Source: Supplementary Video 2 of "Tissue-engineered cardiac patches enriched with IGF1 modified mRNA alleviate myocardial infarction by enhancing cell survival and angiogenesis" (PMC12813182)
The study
The authors seed cardiac progenitor cells, made from human induced pluripotent stem cells, onto electrospun membranes of PLCL (a synthetic polymer) and gelatin (30% gelatin) to build patches. They transfect patches with modified mRNA for the growth factor IGF1 and test them in a rat model of myocardial infarction.

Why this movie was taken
It belongs to the description of patch construction in the dish, before any implantation. Membranes were cut into 15 mm circles, held in 24-well plates under a ring of 10 mm inner diameter, and seeded with about 4 million progenitor cells on day 6 of differentiation; the text cites this movie for day 15. It is a single view of a white sheet in a round clear well, with no fluorescent marker named and no labels, clock or scale bar. The paper does not give the frame interval or playback speed, or say whether this patch was transfected. The file was matched by order and content.

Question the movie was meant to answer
How does the cell-seeded patch look and behave in the well at this stage of culture?

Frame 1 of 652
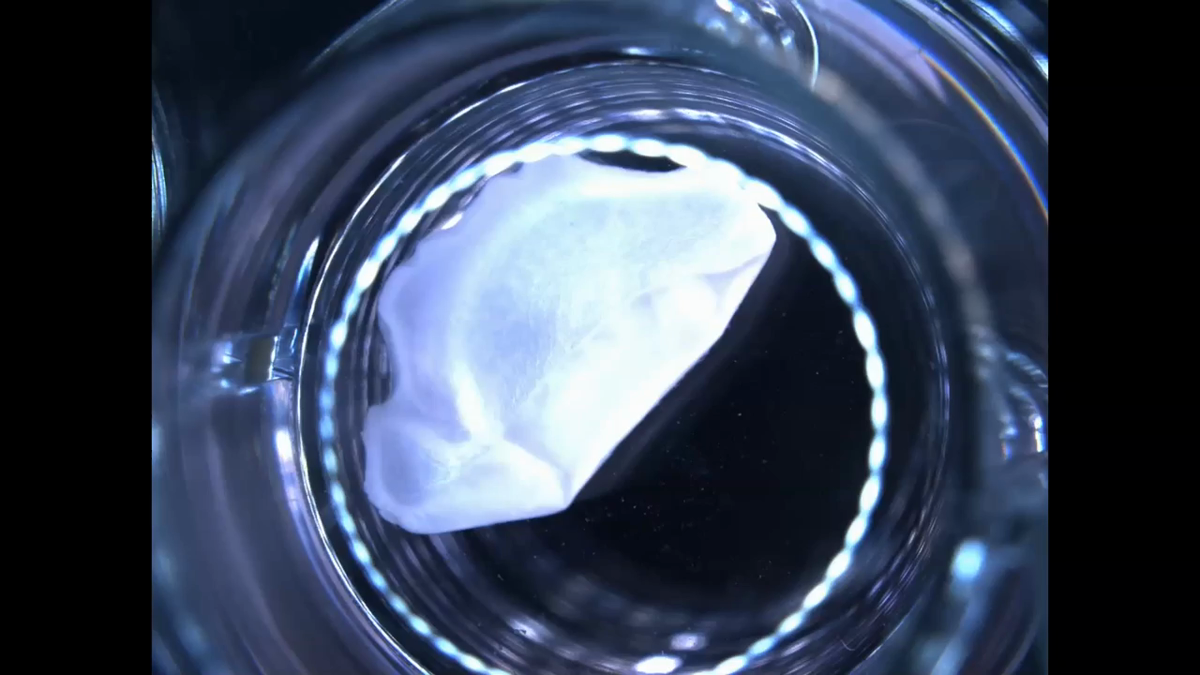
The patch is a living layer of human cardiac cells carried on a PLCL-gelatin fibre sheet. The gelatin offers integrin-binding sites, and the elastic polymer bears load while bending easily. Progenitors seeded at day 6 would normally become cardiomyocytes by about day 15. In such cells, spontaneous depolarisation opens calcium channels, calcium released from the sarcoplasmic reticulum drives myosin to pull on actin, and gap junctions spread the excitation so that neighbours shorten together. The movie can therefore test whether the cells pull hard enough, and in enough synchrony, to bend their own scaffold; with no marker, sheet movement is the only readout of contraction.

In this frame the patch lies free in the well, no longer a flat disc: it is folded along long straight edges, creased at one corner and wavy at its margin. A curved band separates a faintly textured inner zone from a smoother rim, probably the imprint of the 10 mm seeding ring, with cells inside and mostly bare membrane outside. Individual cells cannot be resolved. Steady cell traction on one face could have helped curl the sheet, but handling or release from the ring could fold it too. A single frame cannot show whether it beats.

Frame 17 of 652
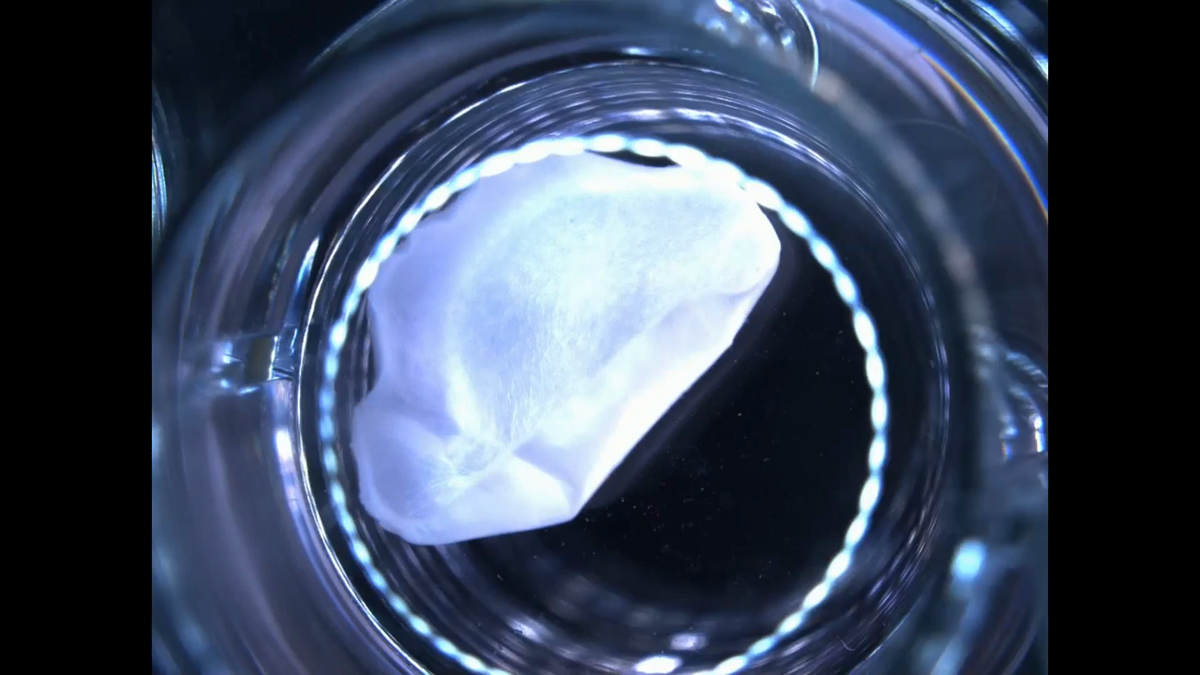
The patch changes shape by itself, opening outward: the overturned flap draws back from the textured, probably cell-bearing zone, uncovering more of it, while the wavy outer margin spreads and smooths. The sheet moves only a little at first, opens mostly in one step midway, then holds its new shape. The picture refreshes only about every five frames, so the true speed of that step is not resolved. The well stays still, so this is real bending of the sheet, and at least part of the folding seen at the start was not fixed.

If the cells line the inner face of the fold, their shortening would curl the sheet inward, so this opening fits relaxation: calcium is pumped back into the sarcoplasmic reticulum, myosin lets go of actin, and the elastic PLCL-gelatin fibres spring back. Because flap and far margin shift together, many cells probably change tension at nearly the same time. Contraction of cells on the opposite face, or a push from moving medium, could also open it. A return to the folded state, repeated regularly, would establish beating.

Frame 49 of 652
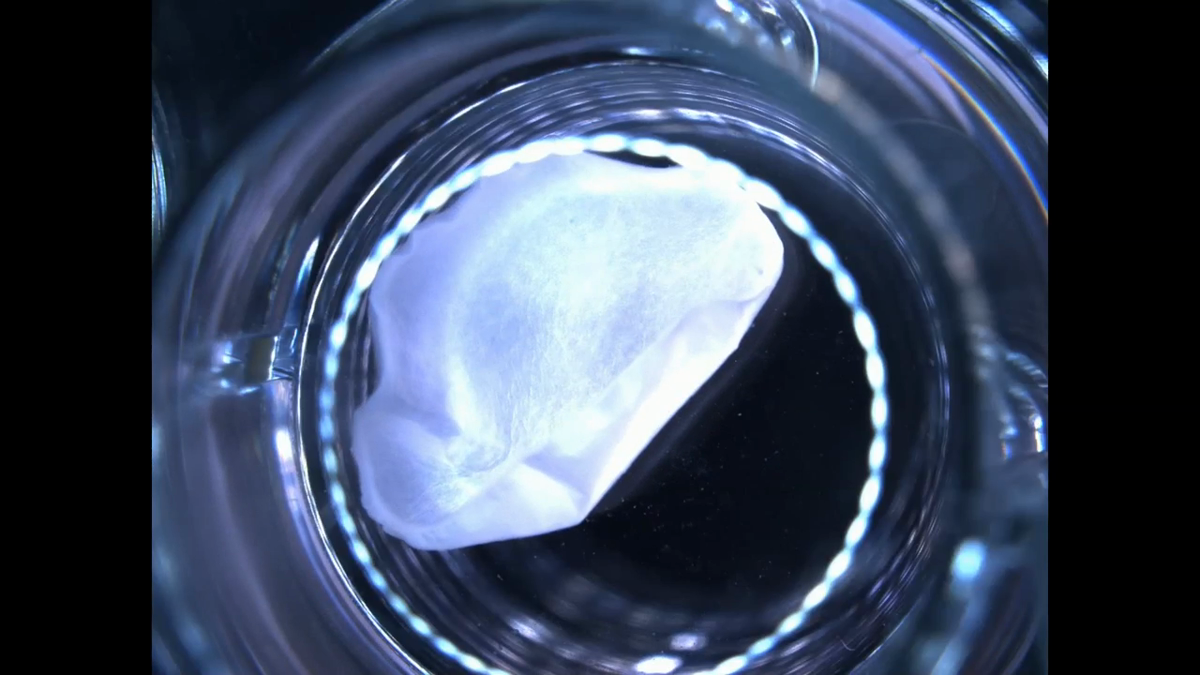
The patch keeps relaxing outward, more slowly than in the earlier quick step, and does not fold back. The overturned flap withdraws a little further from the textured, probably cell-bearing zone, exposing a small pit near one end of the fold. The creased corner and nearby margin shift slightly outward. Most of this happens in the first half of the interval, then the sheet nearly settles. The tight puckers beside the crease also loosen into a rounded fold, so local strain in the membrane is probably easing.

A fast opening followed by a slow tail fits a sheet whose cells have dropped their tension: the elastic fibres recoil first, then drag from the medium and viscoelastic creep slow the last part. A passively folded membrane unfolding after handling would look much the same. No new contraction appears here, so beating is still unproven; with the frame interval unknown, this could be the pause between beats or a one-off unfolding.

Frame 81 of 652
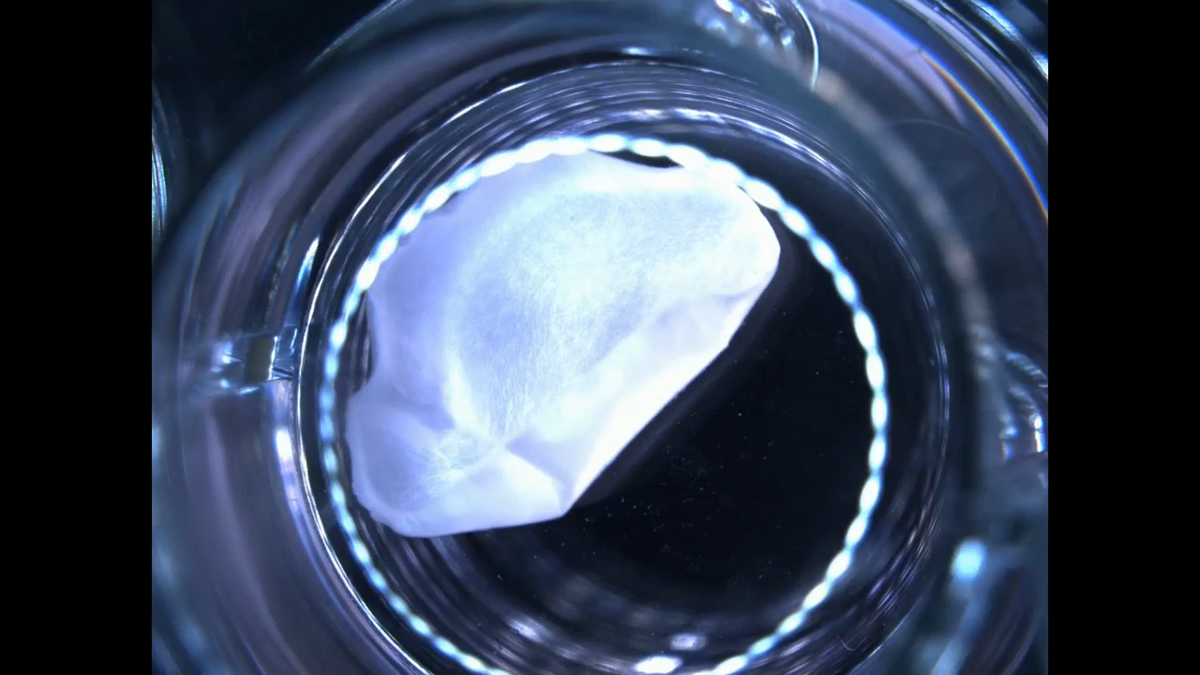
The cells probably contract here and have begun to relax. After a small initial inward movement, the overturned flap sweeps quickly back over the textured zone, hiding the pit exposed earlier, and the creased corner and nearby margin draw in with it. The fold is deepest about two-thirds of the way through, then reopens more slowly. It is still partly closed at the end. The well and the debris beside the sheet stay put, so a moving stage or stirred medium is unlikely.

This return weakens the one-off unfolding considered earlier and fits the earlier opening being the relaxation of a previous beat. Flap and corner move together, as expected if a calcium rise spreads through coupled cardiomyocytes and their shortening bends the sheet toward the cell-bearing inner face. The slower reopening fits calcium re-uptake plus elastic recoil of the fibres against fluid drag. Regular repeats are still needed to establish a rhythm.

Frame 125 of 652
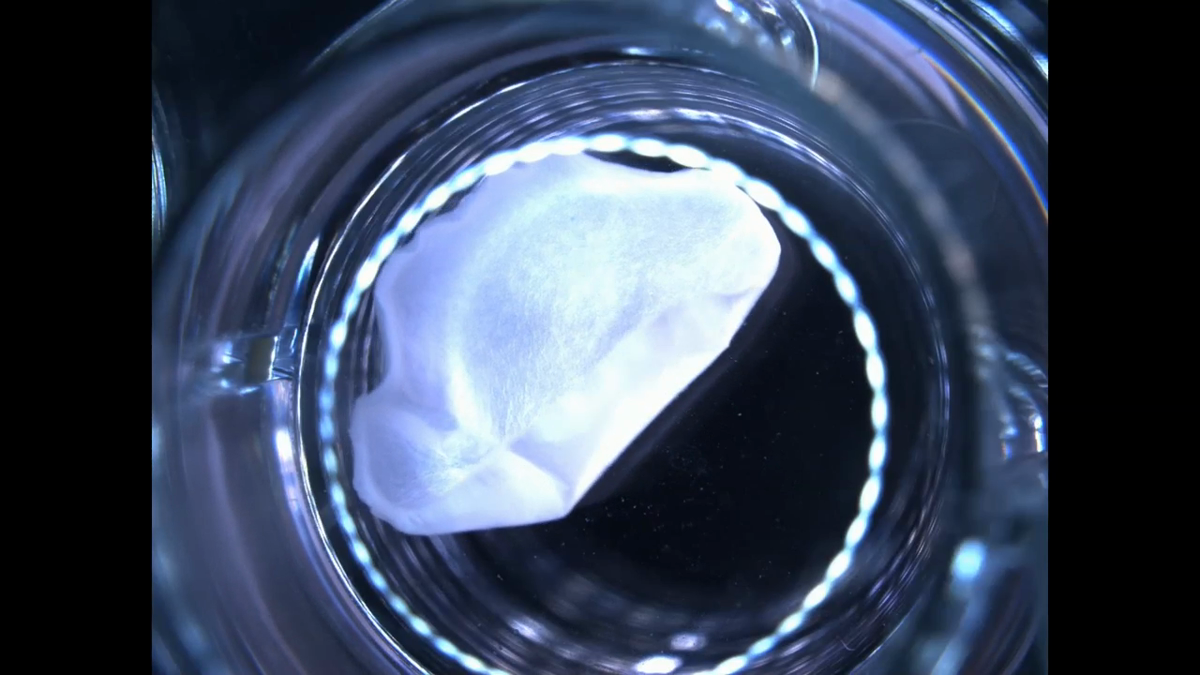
The cells finish relaxing, then probably contract again, beginning a second closure after a clear rest. For most of the interval the flap slowly draws back, re-exposing the small pit by the fold, and then holds almost still. Just before the current frame the movement reverses: the flap has come about a third of the way in and covers the curved ridge beside the pit, and the far margin pulls inward and becomes scalloped. A closing stroke after slow opening and a pause is what a calcium-triggered twitch followed by calcium re-uptake would produce, and medium drift would not easily reset and repeat it.

The scalloping suggests that the textured zone shortens and drags in the smoother, probably cell-free rim, which buckles because it cannot shorten itself. The first frame had the same wavy margin, so it probably caught an earlier contraction. Counting that one, closures come at broadly similar spacing, supporting spontaneous, coordinated beating; regularity needs more cycles, and the true rate is unknown.

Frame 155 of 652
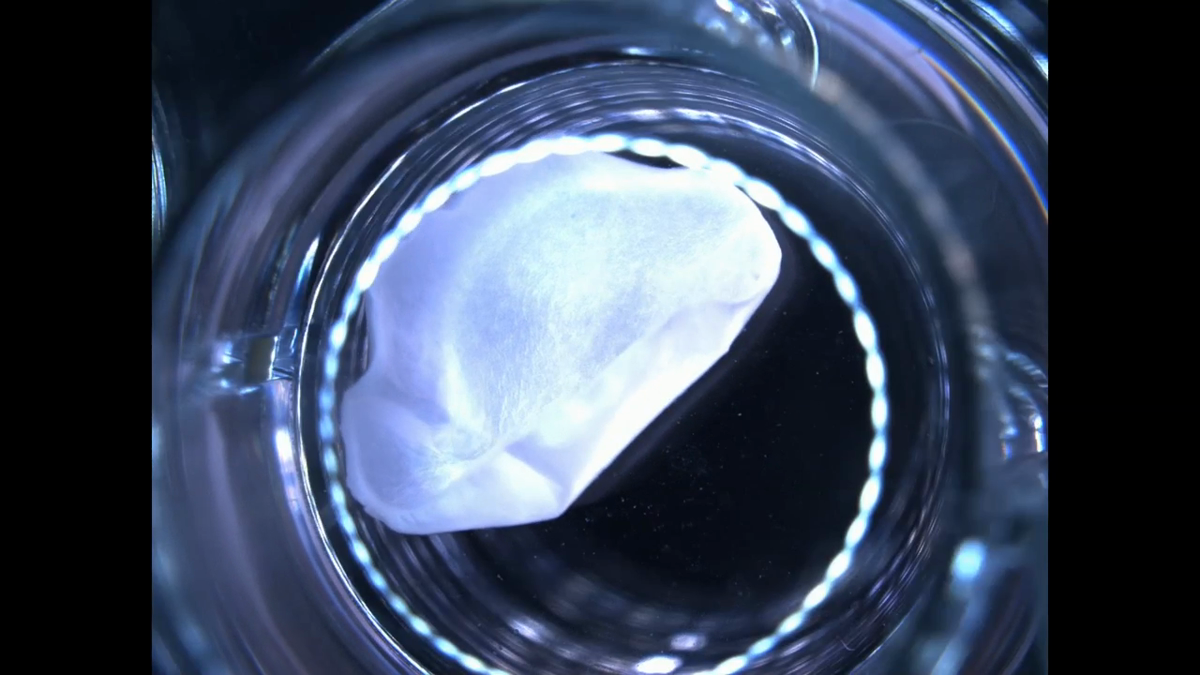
The cells probably finish the twitch that had just begun and then relax, completing another beat. The flap keeps folding inward over the textured zone for roughly the first third of the interval, drawing the creased corner in with it. It then turns back without a long hold and reopens more slowly, uncovering the pit again while the opposite margin spreads and loses most of its scallops. That brief peak fits a short calcium transient rather than a sustained contracture: as calcium is pumped back into the sarcoplasmic reticulum and myosin detaches, the stretched and bent fibres recoil.

The deepest fold comes about 65 frames after the previous one, close to the gap between that closure and the one probably under way at the start, so regular, spontaneous pacing by coupled cardiomyocytes gains support. As the fold reopens, the whole patch, textured zone included, also turns by about 1.7 degrees, as it did after the previous peak, and does not turn back. The recoiling flap probably pushes against the floor or medium, so part of each beat's work goes into moving the sheet.

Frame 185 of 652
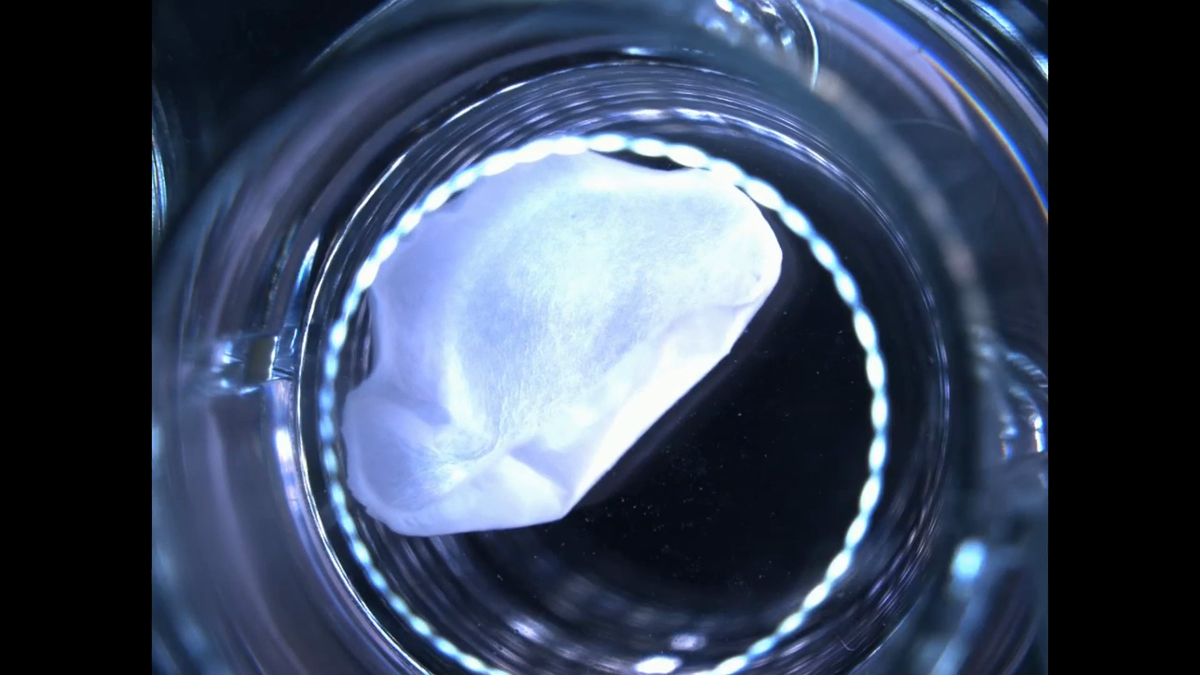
The cells are probably in the resting part of their cycle, equivalent to diastole, for most of this interval, while the sheet finishes recoiling. The flap draws back slightly further, mostly early on, exposing more of the textured zone and the curved ridge beside the pit, and then almost stops. The patch as a whole keeps the orientation it reached during the last reopening, so it does not turn back at rest. At the current frame a slight reversal appears: the far margin and the flap have both edged inward, so the next twitch is probably just beginning, close to when a roughly 65-frame spacing would call for it.

The slowing fits cells whose calcium is already low and whose cross-bridges have mostly detached, leaving elastic fibres to settle against fluid drag. The membrane is therefore probably lagging behind the cells, so its slow tail should not be read as their relaxation time. The sheet again stopped partly folded, so some curvature persists between twitches, from set creases, resting cell tension or both.

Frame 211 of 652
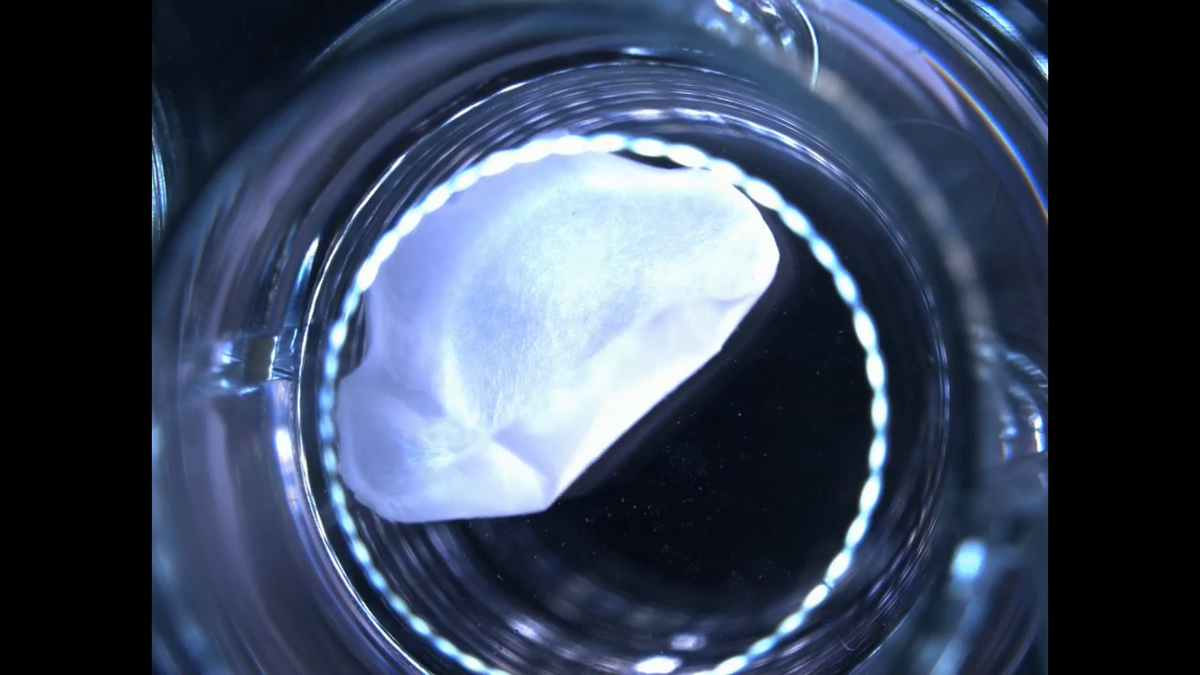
The cells probably fire the expected twitch and are now partway through relaxing. The flap starts inward slowly, then sweeps over the textured zone and hides the pit, with the creased corner drawing in alongside it. The fold is deepest around frame 202, and the flap then turns straight back without a plateau. It now exposes part of the textured zone again.

This peak falls close to 65 frames after the last, as predicted, so regular spontaneous beating is now well supported. A steady interval fits pacemaker-like cells depolarising slowly to threshold between beats and exciting their neighbours through gap junctions. The same crease hinges each time, so the sheet probably bends where it is already weakest, and fold depth should not be read directly as cell force. The corner looks behind the flap only because the whole patch has turned by another 1.5 degrees or so as the fold reopens; relative to the textured zone, corner and flap recover together. That gives no sign that cells near the corner relax later than the rest.

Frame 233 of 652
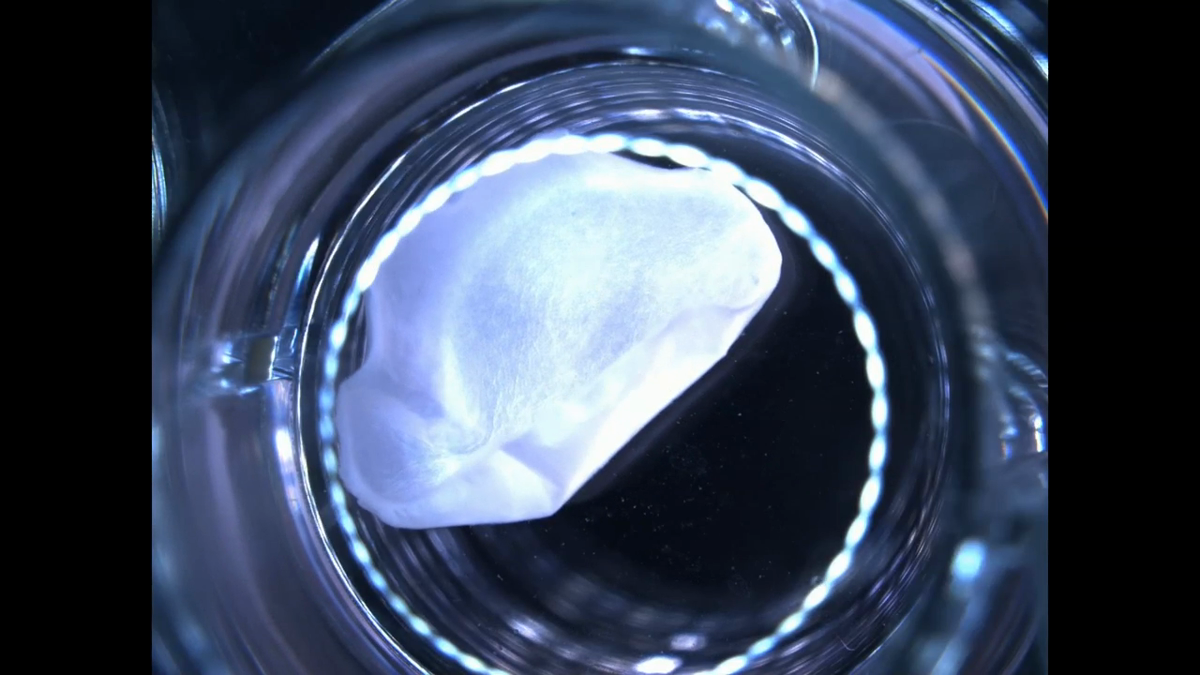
The cells are probably nearing the end of relaxation, and the sheet completes its recoil without a new twitch. The flap keeps drawing back from the textured zone, fastest in the first half of the interval. This uncovers the pit again, along with the curved ridge near the creased corner, and then the flap only creeps. The corner moves outward in step with the flap, and both have regained about nine-tenths of their travel.

That shared course fits one sheet recoiling as a unit once its cells let go, with no local pocket of delayed relaxation at the crease. The patch as a whole stays at its new, slightly turned position. The same landmarks reappear as after earlier beats, so the elastic fibres still restore the fold between twitches, with no obvious sign of sustained contracture. In cardiomyocytes, this quiet phase is when calcium stores refill and ion channels recover, readying the cells to fire again. At the roughly 65-frame spacing, the next closure should peak near frame 267.

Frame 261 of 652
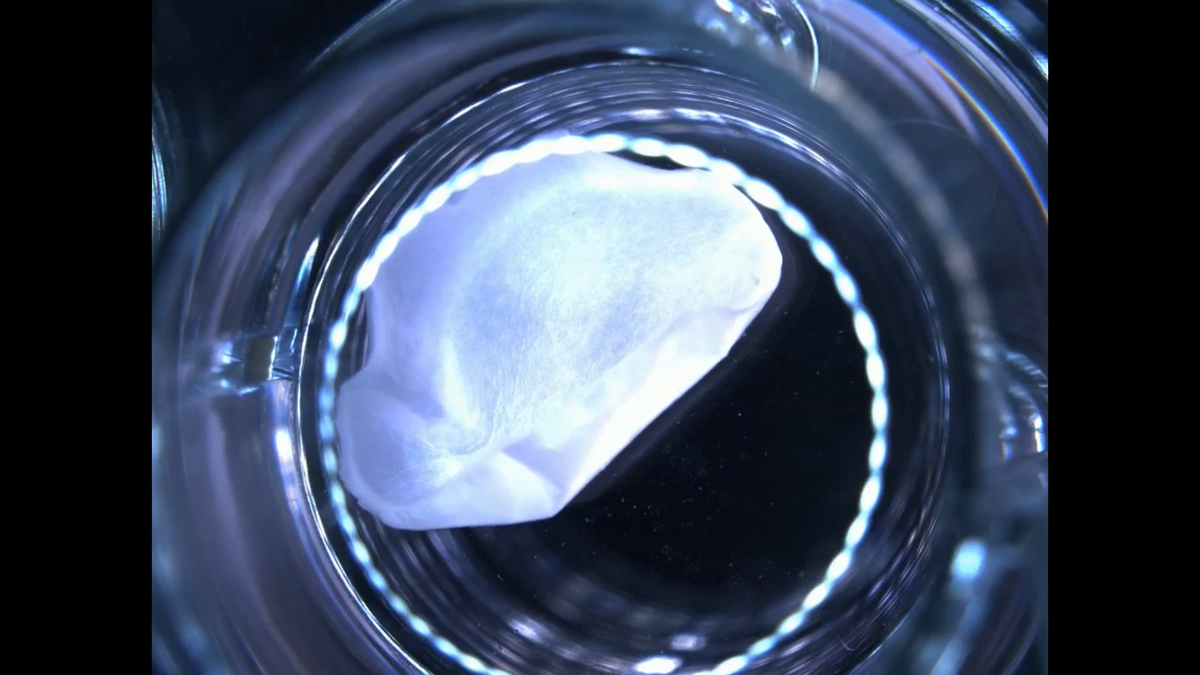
The cells are probably still resting between beats. After a slight further outward settling of the flap, the patch holds almost still, with the pit and the textured zone exposed and no clear inward movement by the current frame. Such stillness suggests elastic recoil and cell tension have come close to balance, so the fold that remains reflects set creases, resting tension or both, rather than unfinished drag.

The earlier closures were already under way several frames before their deepest point, so a peak near frame 267 now requires an unusually quick start. The next beat is therefore probably a little late, and the roughly 65-frame spacing should be treated as approximate. Spontaneously beating stem-cell-derived cardiomyocytes often vary from beat to beat, because small differences in pacemaker currents and calcium release change how long cells take to reach threshold. A longer pause or a missed beat cannot be excluded yet.

